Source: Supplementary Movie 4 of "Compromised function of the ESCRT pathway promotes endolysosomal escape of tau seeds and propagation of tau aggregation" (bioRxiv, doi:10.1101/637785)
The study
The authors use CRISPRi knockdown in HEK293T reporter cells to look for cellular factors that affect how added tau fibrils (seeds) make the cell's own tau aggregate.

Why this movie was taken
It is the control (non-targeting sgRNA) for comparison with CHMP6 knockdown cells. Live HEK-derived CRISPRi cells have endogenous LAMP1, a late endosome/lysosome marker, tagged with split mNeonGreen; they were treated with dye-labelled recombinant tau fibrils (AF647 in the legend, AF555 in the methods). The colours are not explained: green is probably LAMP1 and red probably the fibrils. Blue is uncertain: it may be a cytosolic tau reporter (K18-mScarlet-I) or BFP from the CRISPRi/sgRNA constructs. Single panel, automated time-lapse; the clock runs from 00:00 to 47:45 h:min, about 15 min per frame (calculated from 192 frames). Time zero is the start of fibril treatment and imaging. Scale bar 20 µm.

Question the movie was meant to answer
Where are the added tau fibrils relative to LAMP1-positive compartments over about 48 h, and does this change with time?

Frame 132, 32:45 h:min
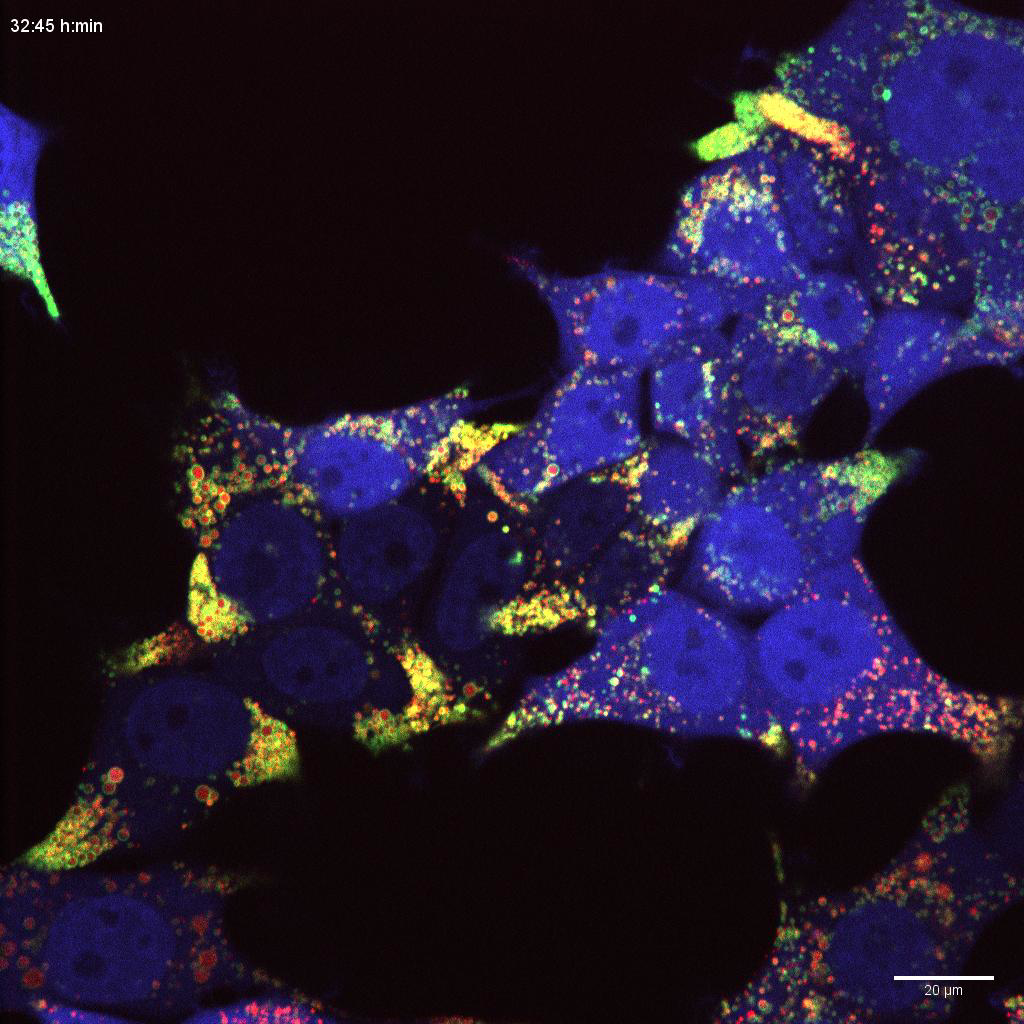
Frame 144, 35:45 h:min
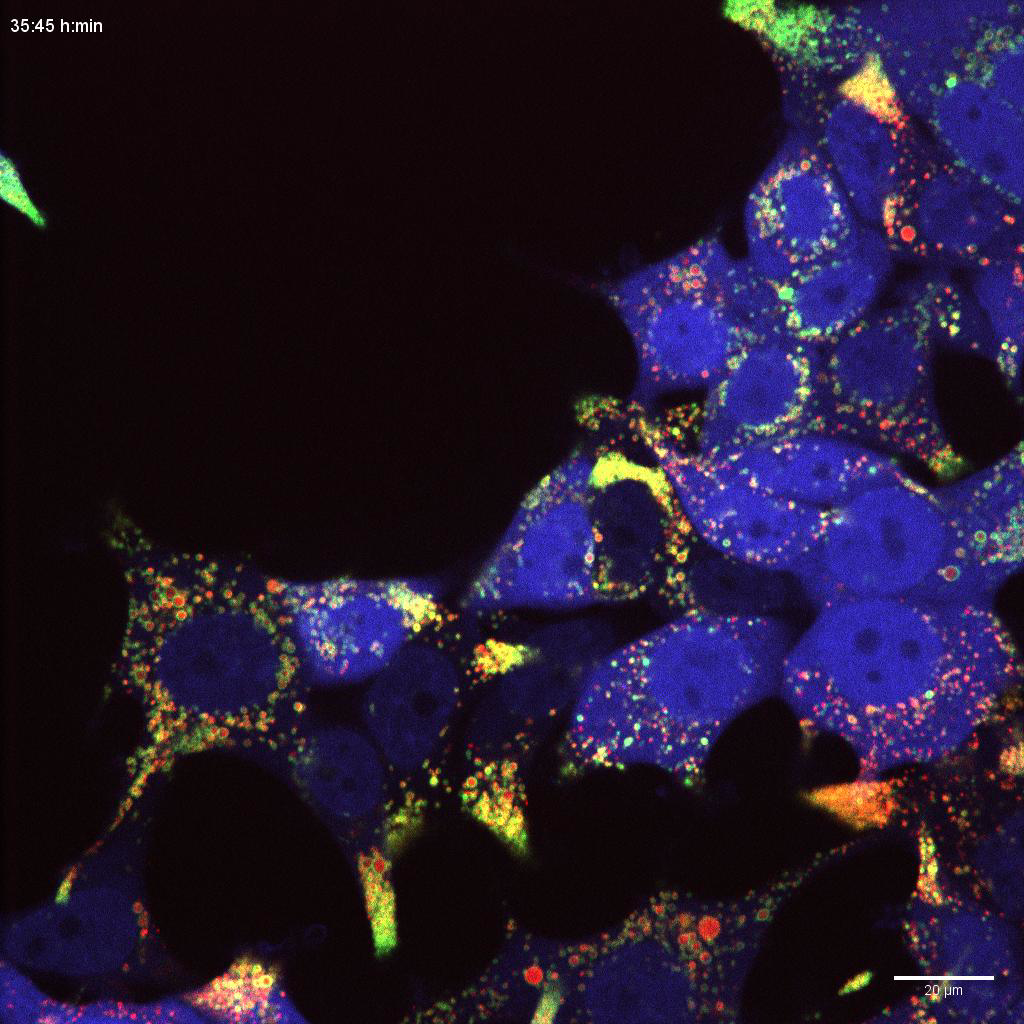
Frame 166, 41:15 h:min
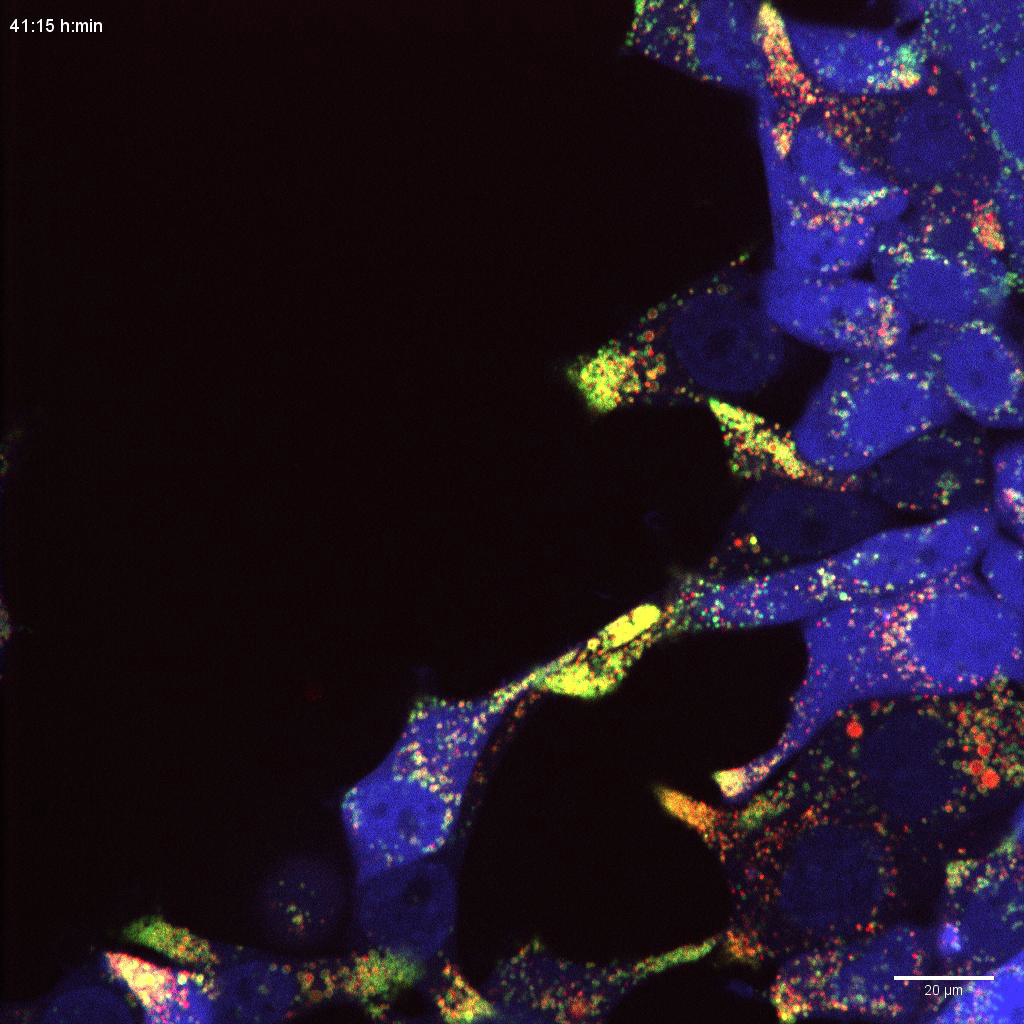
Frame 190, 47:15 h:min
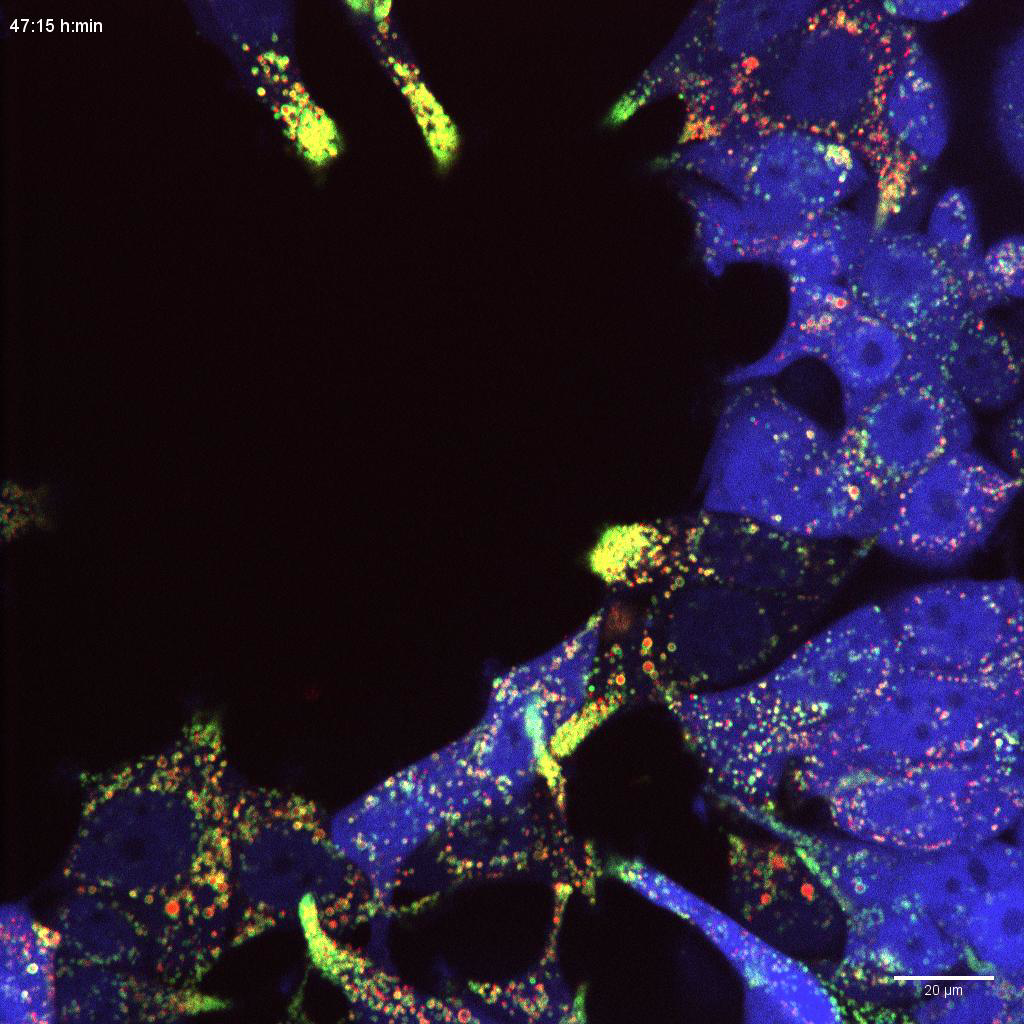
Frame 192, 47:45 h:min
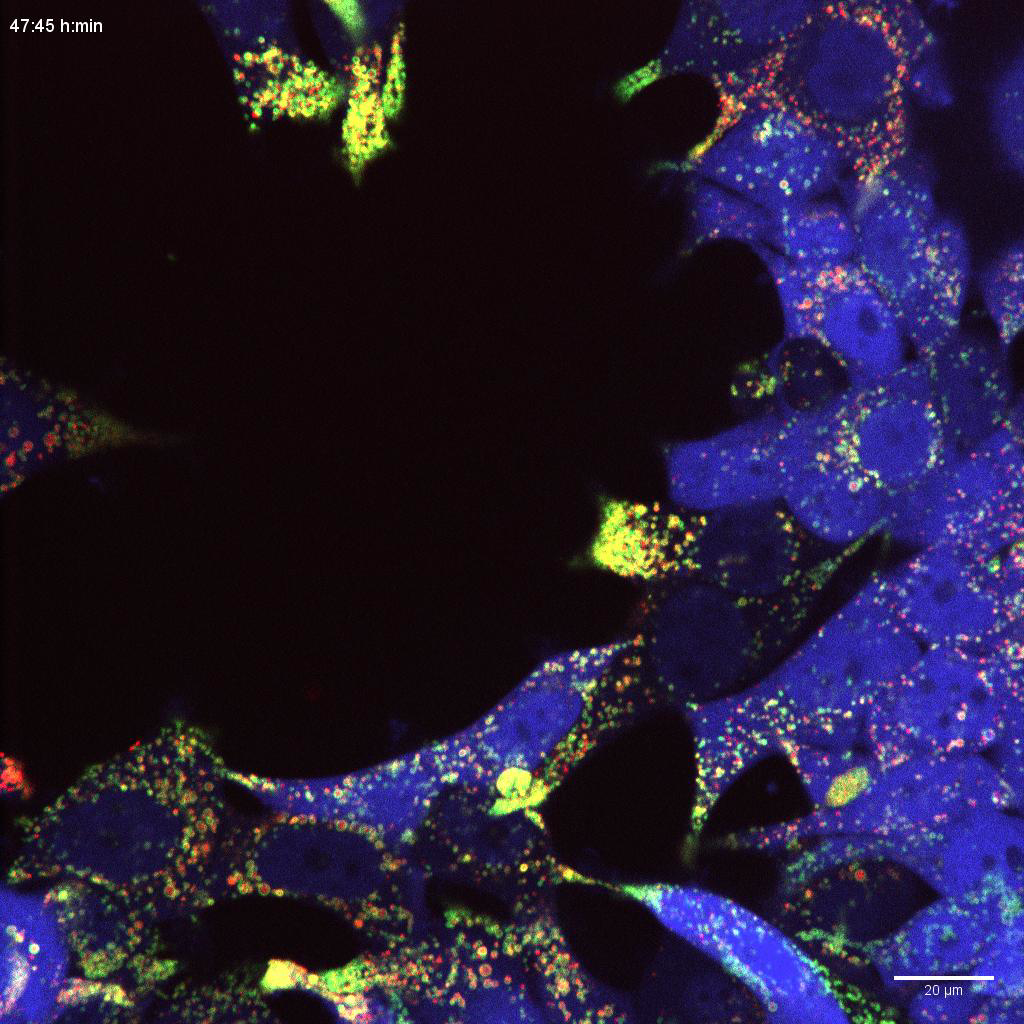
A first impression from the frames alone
Organelles in packed cell tips look sorted by cargo: LAMP1-rich, fibril-poor at the far tip, fibril-filled rings toward the nucleus. The notes treat these clusters as uniformly loaded. In close-ups at frames 148, 159, 164, 170 and 181 the outermost part of the cluster is dominated by LAMP1, while the larger, more strongly fibril-filled rings lie between cluster and nucleus. The order survives changes of tip shape over hours. Lysosome position is known to correlate with acidity and maturation state in other cells, and large cargo-filled organelles may move poorly into thin tips. Sorting by size, age or motor recruitment is therefore possible. A thinner tip, a slight focus difference between channels, or motion between sequential channels could imitate it.

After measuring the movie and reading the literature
Cell tips: more LAMP1, not less fibril
In human cells fed labelled tau fibrils, clusters of lysosome-like organelles at the cell edge show slightly less fibril signal per unit of the lysosome marker LAMP1 than parts further in (30 of 39 tracked clusters, typically about 10%, about 35% in the clearest cell), mainly because LAMP1 signal is higher at the edge and not because fibrils are missing or organelles are smaller there.

Three parts of the finding came out differently. The size order was not found: ring radius is unrelated to position in the target cell (rho 0.04, 411 rings) and movie-wide (rho -0.04). The tip is not fibril-poor in absolute terms: across clusters red is higher inside in only 16 of 39, while green is higher at the edge in 32 of 39. The ratio gradient itself is real but modest.

In the named cell the fibril/LAMP1 ratio roughly doubles from tip toward nucleus at frames 148, 159, 164 and 170, with weaker or non-monotonic profiles at 175 and 181. In 12 strictly matched frames the inner part exceeds the tip in 12 (0.65 to 0.97), and in 11 after high-pass filtering. Across the movie 30 of 39 tracked clusters have the same sign, raw and high-pass alike, with a typical difference near 10%; another track definition gave 47 of 58. Tracks share cells and one field. Strongly BFP-labelled cells are not significant in some versions (18 of 28; 11 of 16 high-pass), and sideways differences in single frames are nearly as large.

Channel shift is at most 0.2 pixel, and the sign does not depend on the direction a tip faces. Focus differences between channels cannot be tested without z-stacks.

The CHMP6-knockdown movie repeats the sign (12 of 12; 10 of 11 raw, 11 of 11 high-pass), so it is not particular to control cells. The Rab7a movie shows the reverse, so I claim it only for the LAMP1 movies.

The likeliest reading is ordinary heterogeneity of lysosomes by position. A review reports that peripheral lysosomes differ in size and acidity and that internalised dyes do not always reach them. That fits a lower cargo/marker ratio, but the dominant component measured here is higher LAMP1 at the edge. Unresolved LAMP1 carriers or surface LAMP1 in thin tips could produce this and remain a serious rival. Age, acidity and motor recruitment were not measured, and the time course is ambiguous because the cells in view change.

The source paper plots whole-image overlap only (Fig 4C; Methods), and Fig S1 shows no positional analysis. What is left as new is a small within-cluster ratio gradient with tau fibrils, a minor example of a known kind.

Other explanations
1) Extra unresolved LAMP1 at edges (small carriers, tubules, surface LAMP1) on otherwise equal organelles: about 25%. For: green, not red, drives the ratio (32/39 vs 16/39), and high-pass shrinks the effect from 0.155 to 0.10 log2 (0.04 in weak-BFP clusters). Against: high-pass still positive in 30/39; ring ratios rise too. Not separable without super-resolution or a surface stain.
2) Size sorting: about 3%. Against: no radius trend; ratio rises at fixed radius. The ring measure pools cells movie-wide and is near the resolution limit in packed tips.
3) Optical or display artefact: about 10%. Against: red-green shift <=0.2 px; no direction dependence; brightness-matched subset still positive (0.10 log2, 63%). For: no z-stack, compressed 8-bit video, channel focus offset and thickness untestable.
4) Motion between channels: under 2%; no fixed radial sign expected.
5) Neighbouring cells with different loading in one cluster: adds scatter and contributes to the right-protrusion picture; does not explain the isolated target cell.

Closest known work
Nearest opened: PMC9323414 (review): peripheral lysosomes smaller, less acidic; fluid-phase dyes do not always access the peripheral pool even after overnight loading. Same: outer/inner difference in cargo loading. Differs: soluble dyes, no tau fibrils, no gradient within a packed tip; and here absolute fibril signal is not lower at the edge. Its primary source, Johnson et al. 2016 (PMC4792074), was tried but is not in the open collection.
PMC8938454 (opened): Arl8b on peripheral lysosomes; RUFY3/dynein set size and position; no fibrils.
PMC8302662 (opened): enlarged lysosomes kept out of axons; the size effect is not seen here.
PMC3908945 (opened): active transport of enlarged lysosomes unaffected by diameter.
PMC3200357 (opened but no match to search words; abstract only): dextran ends in Rab7/LAMP1 vesicles.
PMC12776041 (abstract only): V-ATPase assembly higher in perinuclear lysosomes.
Left as new: only the small within-cluster ratio gradient with tau fibrils.

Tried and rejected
Channel shift; saturation masking; sideways control and brightness-matched subset; blob size with partial correlation, where the ratio-distance link given size ranged from -0.03 to 0.59; high-pass; direction and rings; target-cell rings; strict target frames and separate red/green. A check gave no output and was rerun as 31 and 32. Tests that cannot be run: single-organelle ratio in registered raw z-stacks, pH or cathepsin probe, motor depletion, two dyes on one population. The ring detector accepts overlapping organelles in packed tips.

